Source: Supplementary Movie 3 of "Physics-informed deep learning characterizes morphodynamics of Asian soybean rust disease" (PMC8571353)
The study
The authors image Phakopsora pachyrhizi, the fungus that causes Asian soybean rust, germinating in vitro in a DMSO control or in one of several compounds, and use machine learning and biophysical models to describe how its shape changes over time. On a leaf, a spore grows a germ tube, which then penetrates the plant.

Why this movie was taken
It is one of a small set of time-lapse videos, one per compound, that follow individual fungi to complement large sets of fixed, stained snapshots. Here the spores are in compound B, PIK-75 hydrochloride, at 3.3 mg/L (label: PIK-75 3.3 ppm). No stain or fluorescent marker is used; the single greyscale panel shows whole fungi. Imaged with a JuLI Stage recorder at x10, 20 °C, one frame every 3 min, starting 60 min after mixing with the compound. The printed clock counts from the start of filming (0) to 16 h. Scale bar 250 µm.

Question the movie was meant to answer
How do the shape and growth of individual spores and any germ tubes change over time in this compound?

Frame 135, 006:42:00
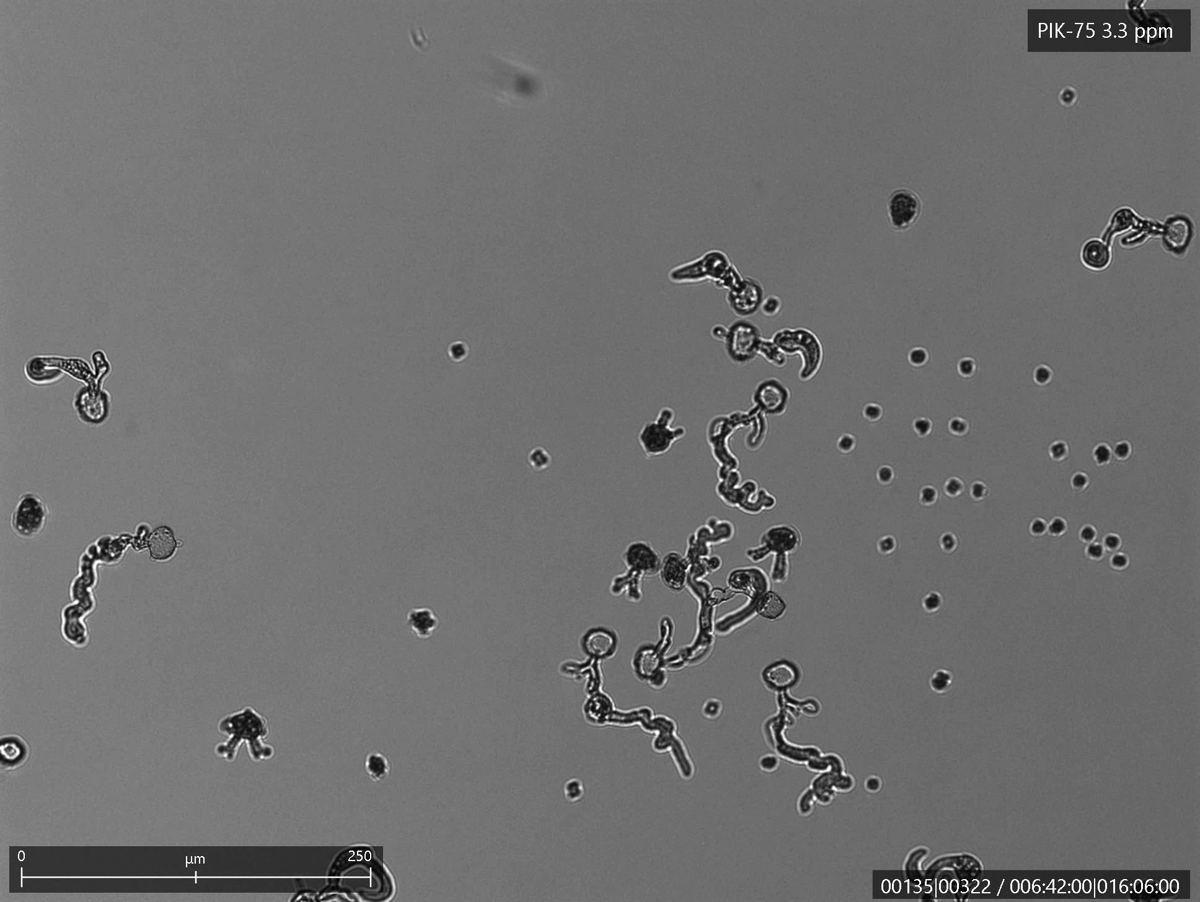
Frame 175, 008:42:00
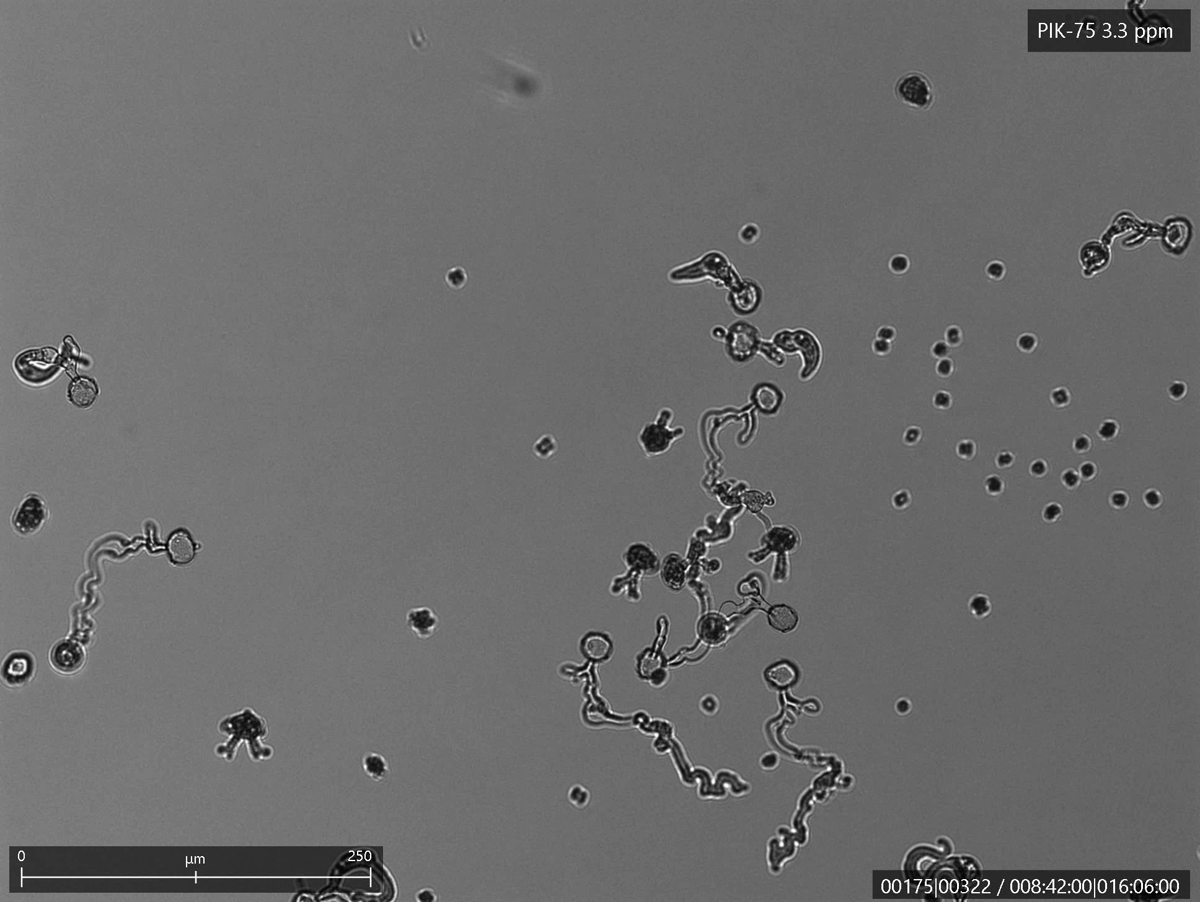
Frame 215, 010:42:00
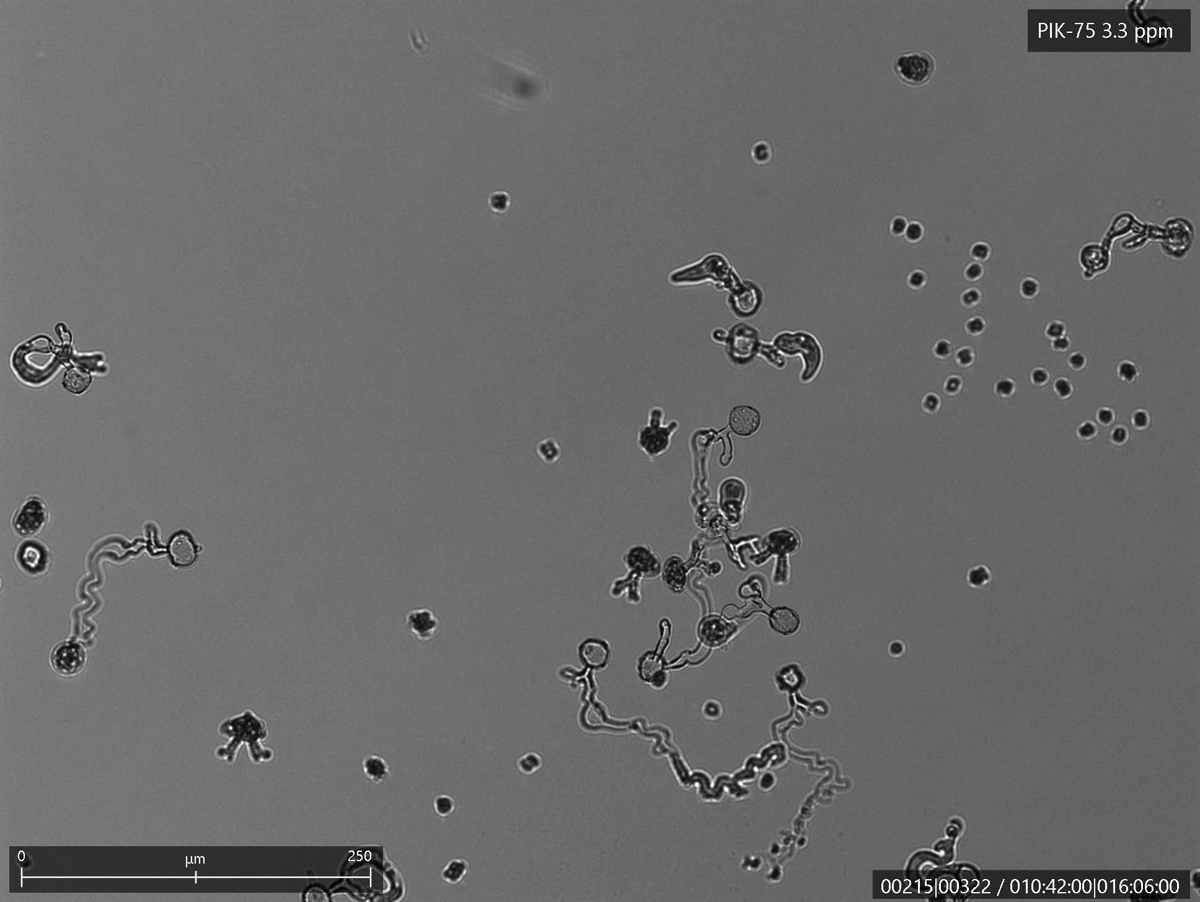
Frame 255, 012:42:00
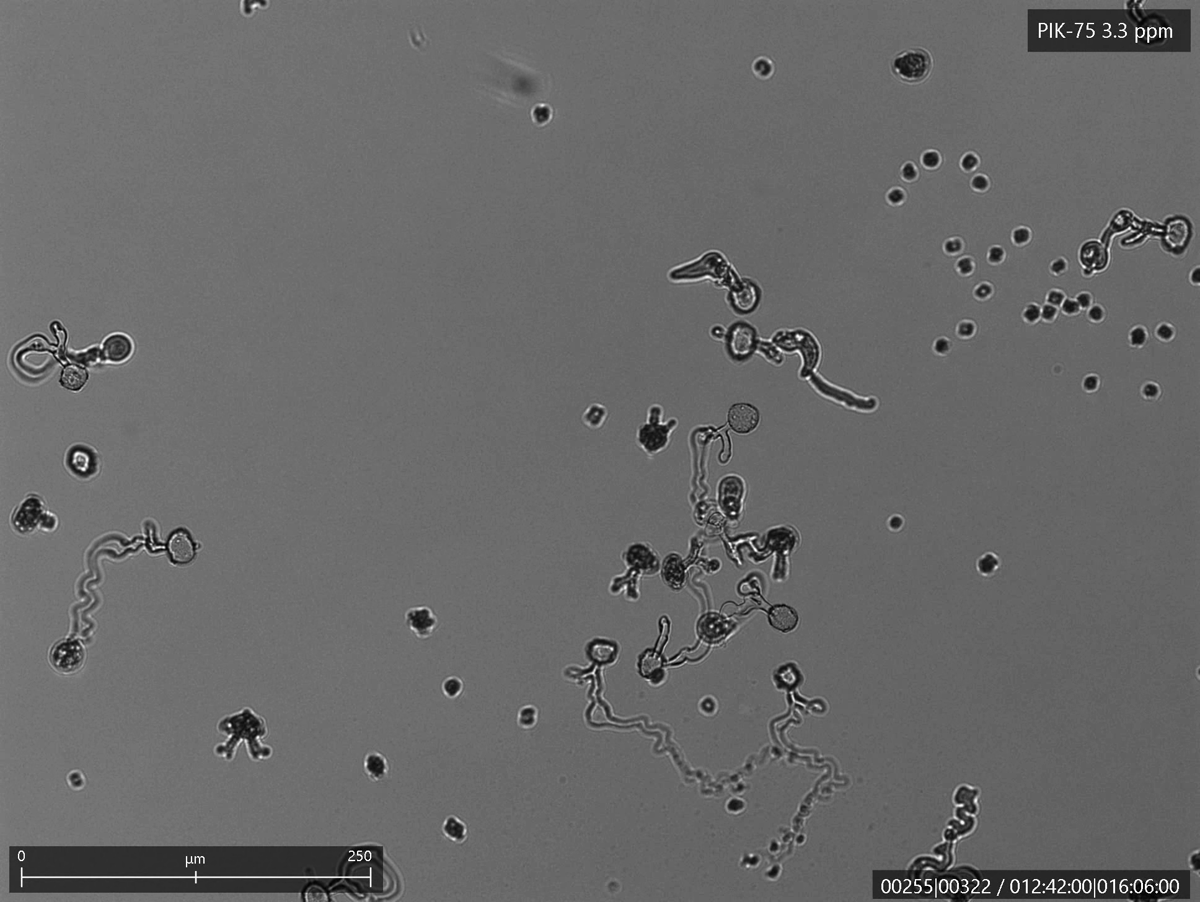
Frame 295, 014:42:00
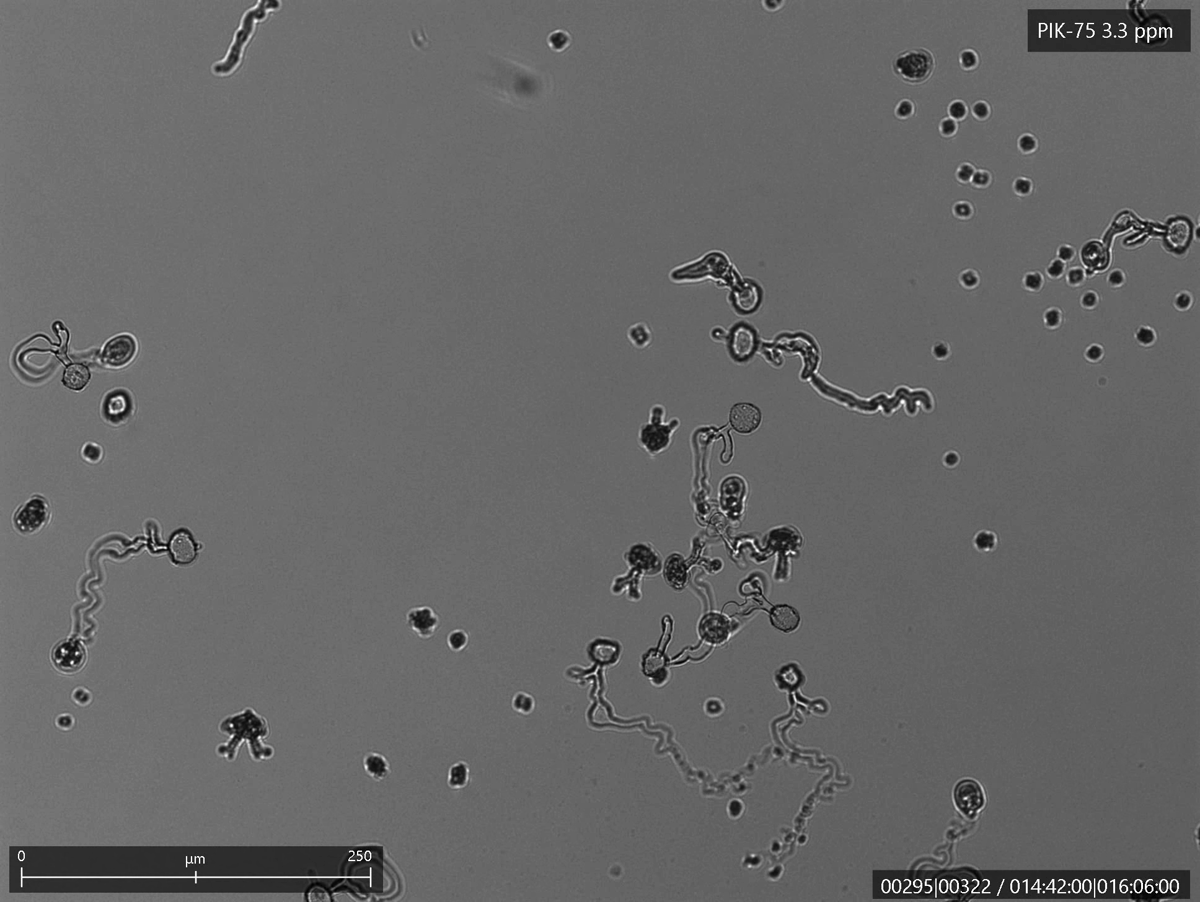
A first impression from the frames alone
Thin, peg-like process grows from a paling tip to a dead-looking neighbour, and lobes later appear on that neighbour's far side. Seen: the tip widens and pales near 8:00. A process much thinner than a normal tube leaves from 8:12, reaches a germling that contracted hours earlier, forks by about 9:27 and keeps lengthening. One prong empties from about 13:03 and small lobes appear beyond the dark spore over the next 40 min. Known: rust appressoria can emit narrow penetration structures. Inference: this could be a peg-like outgrowth without a plant, growth across or into a dead sibling, or an outgrowth from the 'dead' spore itself. The last would mean early collapse is not always death. Plain overlap of a narrow branch remains possible.

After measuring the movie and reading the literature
Thin fungal branch crosses a dead neighbour's outline
In one event seen in one movie, a rust germling in the kinase inhibitor PIK-75 sends out an unusually thin, branched process that touches a long-arrested neighbour, is pulled away from it, then grows across its outline and comes out on the far side, so the late "lobes" are most likely the process's own tips and not the dead spore reviving.

This is one event in one movie, and the key question of depth cannot be answered from it: a single unstained 10x plane does not show whether a thin process runs under, over or through a spore.

What the first reader saw is there. In PIK-75, the tip of one rust germling flattens and pales, then at 8:06-8:09 puts out a process thinner than a germ tube. It reaches a germling that had shrunk and stopped hours earlier, branches at about 8:57 and 9:27, and small bright lobes later stand out on the far side of that dark spore.

Whose lobes are they? I registered the frames and mapped when pixels first changed for good. Change moves in order from the prong to the spore's edge, middle, far side and then the two exits, at 3 of 3 thresholds. By frame 270, 20% of the target's outline has changed; in five control dark-spore regions it is 0 to 3.9%. Two controls did drift later at the loosest threshold, one to 14% by frame 290 against 28% in the target. The lobes also look like the prong, bright with a dark rim, not like the dead germling's tubes. They are best read as tips of the same process. Revival of the dead spore is not supported, though its death was never tested.

The first contact did not hold. Between frames 194 and 196 the branched part was pulled about 14 µm while the spore stayed within 0.35 px of its neighbours' motion. This argues against firm entry or fusion at that contact only. For the second contact the evidence is mixed. An ordinary tube crosses its own empty spore elsewhere in the movie, so overlap is plausible. Against that, fitted advance is slower inside the outline than before it, a pause of about 20-27 min at the edge is possible, and a few spots off the path change. I put passing outside the wall at 0.77 and growth through the spore at about one in seven.

The slender process does not need a dead neighbour: one similar finger left another swelling at frames 78-130. Sampled frames of four other movies show no equivalent, which does not prove that PIK-75 causes it.

The paper's figures cover shapes up to 210 min and report early branching. The nearest study opened shows a different fungus invading these spores. Optical sections with a wall dye would decide.

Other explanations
1) Growth through the dead spore, about 0.14. For: the possible pause at the edge, slower fitted advance, off-path changes. Against: first contact released; spore not displaced. The release speaks only about the first contact, not the second. 
2) Outgrowth from the dead spore, about 0.05. Against: lobes appear only after the front has crossed, have process-like contrast, and no other part of that germling grows. No viability dye, so its death is itself inferred. 
3) Fusion with the target, about 0.03. Against: release at first contact. Fusion at the second contact is untested. 
4) Drift, focus or splice artefact, about 0.01. Against: registration residual about 0.3 px or less (0.65 at frame 150), no identical consecutive frames in 150-321, quiet controls. Two controls did change slowly late on: at the loosest threshold the far-left one reached 14.1% and the upper one 8.7% at frame 290, against 27.7% in the target. 
Peg versus narrow branch as a cell type cannot be told here.

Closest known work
Nearest opened: PMC12401661 (passages), a different fungus, Lecanicillium uredinophilum, coiling round, penetrating and growing inside P. pachyrhizi urediniospores, with electron and confocal microscopy. Same target spore; different invader, and penetration shown there but not here. 
PMC8571353 (source, passages opened): same movie, early branching in PIK-75 reported. 
Search results only, not opened: PMC3431228 (P. pachyrhizi appressoria, gene expression and proteins); PMC5937734 and PMC8306183 (anastomosis tubes joining living germlings in Fusarium and Colletotrichum). 
Left as new: one live sequence of a rust's own slender branch touching, leaving and then crossing a dead sibling. No paper on this was found in 8 title-and-abstract searches; closed-access and older rust papers were not reachable.

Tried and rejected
Template matching across frames 194-195 failed (0.36). Bright-blob tracking sometimes picked a halo beside the spore at (774,556), so only frames where it sat on the process (192, 194, 196, 197) are used. Automatic widths were inconsistent. A path shifted onto the left dark spore changed over 20% of its length because it also crosses another tube; silhouette controls replaced it, extended from 1 to 5 regions. The first report's 'similar speed, no long stall' is withdrawn as evidence: the fits are slower inside and a pause at the edge is possible. The first report's '9 searches' was a miscount; it was 8.

